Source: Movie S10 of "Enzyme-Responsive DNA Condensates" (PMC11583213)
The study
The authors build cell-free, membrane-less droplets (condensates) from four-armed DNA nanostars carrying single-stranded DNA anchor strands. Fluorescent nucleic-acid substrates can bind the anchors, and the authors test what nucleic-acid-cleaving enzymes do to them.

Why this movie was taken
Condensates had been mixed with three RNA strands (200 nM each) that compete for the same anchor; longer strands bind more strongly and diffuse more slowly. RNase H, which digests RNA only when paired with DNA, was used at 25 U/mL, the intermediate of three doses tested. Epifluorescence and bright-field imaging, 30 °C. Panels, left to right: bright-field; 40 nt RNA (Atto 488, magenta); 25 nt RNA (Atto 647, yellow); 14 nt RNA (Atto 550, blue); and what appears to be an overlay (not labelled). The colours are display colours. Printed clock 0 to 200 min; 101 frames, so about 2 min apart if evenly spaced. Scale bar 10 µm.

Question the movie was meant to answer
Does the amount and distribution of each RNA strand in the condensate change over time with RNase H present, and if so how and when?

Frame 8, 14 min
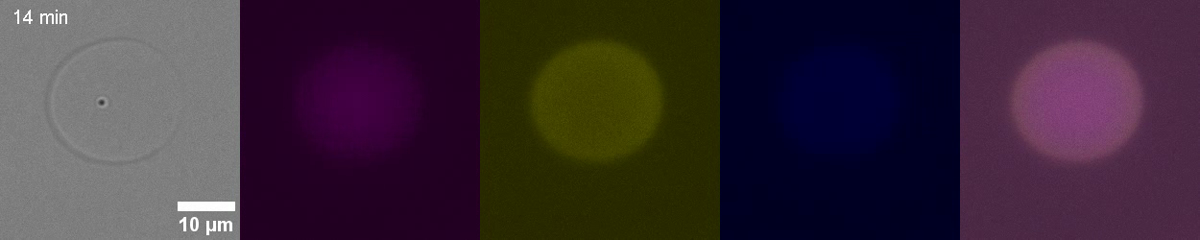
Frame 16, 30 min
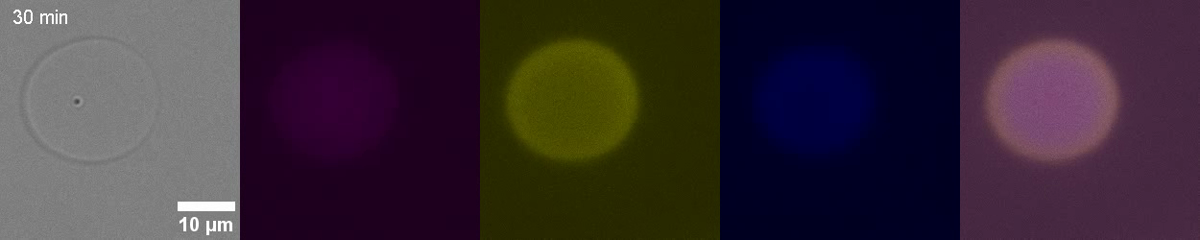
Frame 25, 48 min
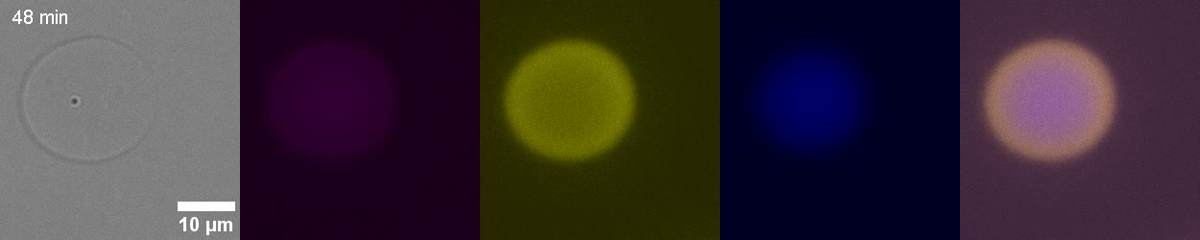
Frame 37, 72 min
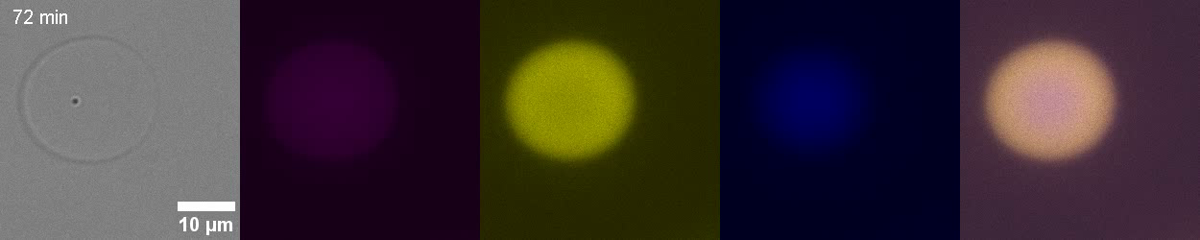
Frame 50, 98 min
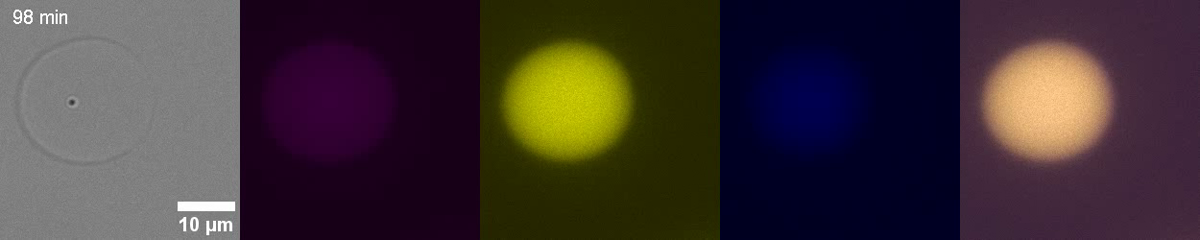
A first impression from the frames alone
The 25 nt front seems to stall beneath the surface, then sweeps through the core. Seen, by eye: the 25 nt rim brightens strongly between about 22 and 40 min while its inner boundary moves little, staying roughly two-thirds of the way out from the centre. It broadens modestly to about 56 min, and the core contrast then collapses by about 84 min. Inference: a standing front is expected when strands entering by diffusion are destroyed before they penetrate further, so its depth would reflect the balance of diffusion, capture and RNase H cutting. Its later advance could mean that cutting has weakened. A simple shrinking-core process also speeds up near the centre, so the pattern alone does not prove digestion.

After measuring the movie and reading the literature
RNA front pauses near the rim, then advances
In this one droplet the 25-letter RNA brightens an outer layer for about 24 minutes without moving deeper and then spreads to the centre; a shorter pause occurs without the enzyme, and whether the enzyme lengthens it is untested.

The 25 nt RNA enters this droplet in two phases. Radial profiles, deprojected with blur calibrated on the late uniform droplet, put the half-rim front at 0.77-0.79 R, about 2.4 um deep, from 16 to 40 min, while the rim rises from 0.40 to 0.74 of its final level. The profile keeps its shape and grows in amplitude. The front then moves to 0.69 R by 56 min and 0.25 R by 80 min, about five times faster at the end. Synthetic fronts are recovered well except very shallow ones, and settings shift the depth but not its constancy. The observation is confirmed in 1 of 1 droplet; no other movie has this condition.

The cause is untested, and part of the evidence runs against digestion. In 2 of 2 enzyme-free movies, 25 nt RNA also brightens the rim before sweeping in, at about 0.71-0.74 R. The pause there is short: about 4 min in S9, a slow creep in S4. These movies start from empty anchors, not from a droplet loaded with 40 nt, so they are not matched controls. A no-digestion model fitted only to 16-40 min also gives a fixed front. A standing front, by itself, therefore shows only that strands are captured in a finite layer that must fill before the front moves.

What that does not explain is the timing. Uptake doubles between 16 and 40 min, whereas in S4 it peaks early and falls, and one no-digestion, constant-supply model cannot fit both phases although it fits S4. Cutting that under-fills the layer and then fades would do so, and the paper states that the enzyme loses activity and gives a 2.1 min digestion half-time. But with that measured rate the model moves the front too early (0.69-0.72 R at 40 min against 0.77), a rising-supply model fits slightly better, and the fading term improves even an enzyme-free fit. I give fading digestion about even odds as the timer.

The source paper reports repopulation and enzyme fading, and Fig. S10 maps this droplet, but the paper calls the intermediate homogeneous and does not mention a standing layer. Its cartoon puts 14 nt outside 25 nt; the movie shows the reverse. The nearest work, PMC9523701, describes and models inward capture fronts in such condensates without digestion. What remains new is one prolonged standing layer with enzyme present. It needs front tracking across RNase H doses and fresh enzyme added mid-stall.

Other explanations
1. Capture layer filling with constant supply, no digestion. For: stall in 2 of 2 no-enzyme movies; fits 16-40 min alone and 40-120 min alone. Against: one parameter set cannot fit both; uptake accelerates here. As whole cause 0.15.
2. 25 nt supply or competition changing with time, without ongoing digestion of 25 nt. For: best single fit over 16-120 min (rms 0.039). Against: 40 nt in the shells is low and nearly flat over 22-56 min, rising slightly at the rim; bulk 25 nt signal is flat, but would include dye on fragments, so this is weak. 0.25.
3. Blur, haze or display scaling. Against: synthetic test, sensitivity runs, flat background. 0.05, although absolute depth is uncertain.
4. Reader's strong form, depth set by the balance including cutting. Depth is similar without enzyme within the method's uncertainty (about 2.4 um here, 2.1-2.4 um in S4), so cutting is not needed to set it. Not excluded; needs a dose series. 0.05.

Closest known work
Nearest: PMC9523701 (opened at passages), same group's reaction-diffusion patterning of DNA condensates. Same: inward capture fronts of competing strands, modelled, including front blurring by finite binding rate. Differs: no digestion. Left as new: a front held still for about 24 min in an enzyme-containing droplet, 1 droplet.
PMC11583213 (source, opened): repopulation and enzyme fading reported; stall not described.
PMC12373509 (opened at passages): sharp constant-speed front of binding strands in DNA condensates, accelerating at the end; swelling, no enzyme, no stall.
PMC9634797 (opened at passages): RNase H degradation of a blocker sets a delay in strand displacement; bulk, not spatial.
Binding-limited penetration of tumour spheroids is an analogue from established knowledge; searches 28 and 33 did not return the theory papers and none was opened.

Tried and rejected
Raw-projection front alone: rejected, projection fills the core; deprojection validated in a check. Absolute depth as evidence for cutting: rejected, settings move it 0.66-0.84 R. Fading-enzyme fit as proof: rejected. Constant digestion: fit drove it to zero. Stall shape alone as evidence for digestion: rejected, a no-digestion model reproduces it over 16-40 min. A check carries a comment about a bounded cutting test that it did not run; that test was run in a check and came out only moderately (front too early).

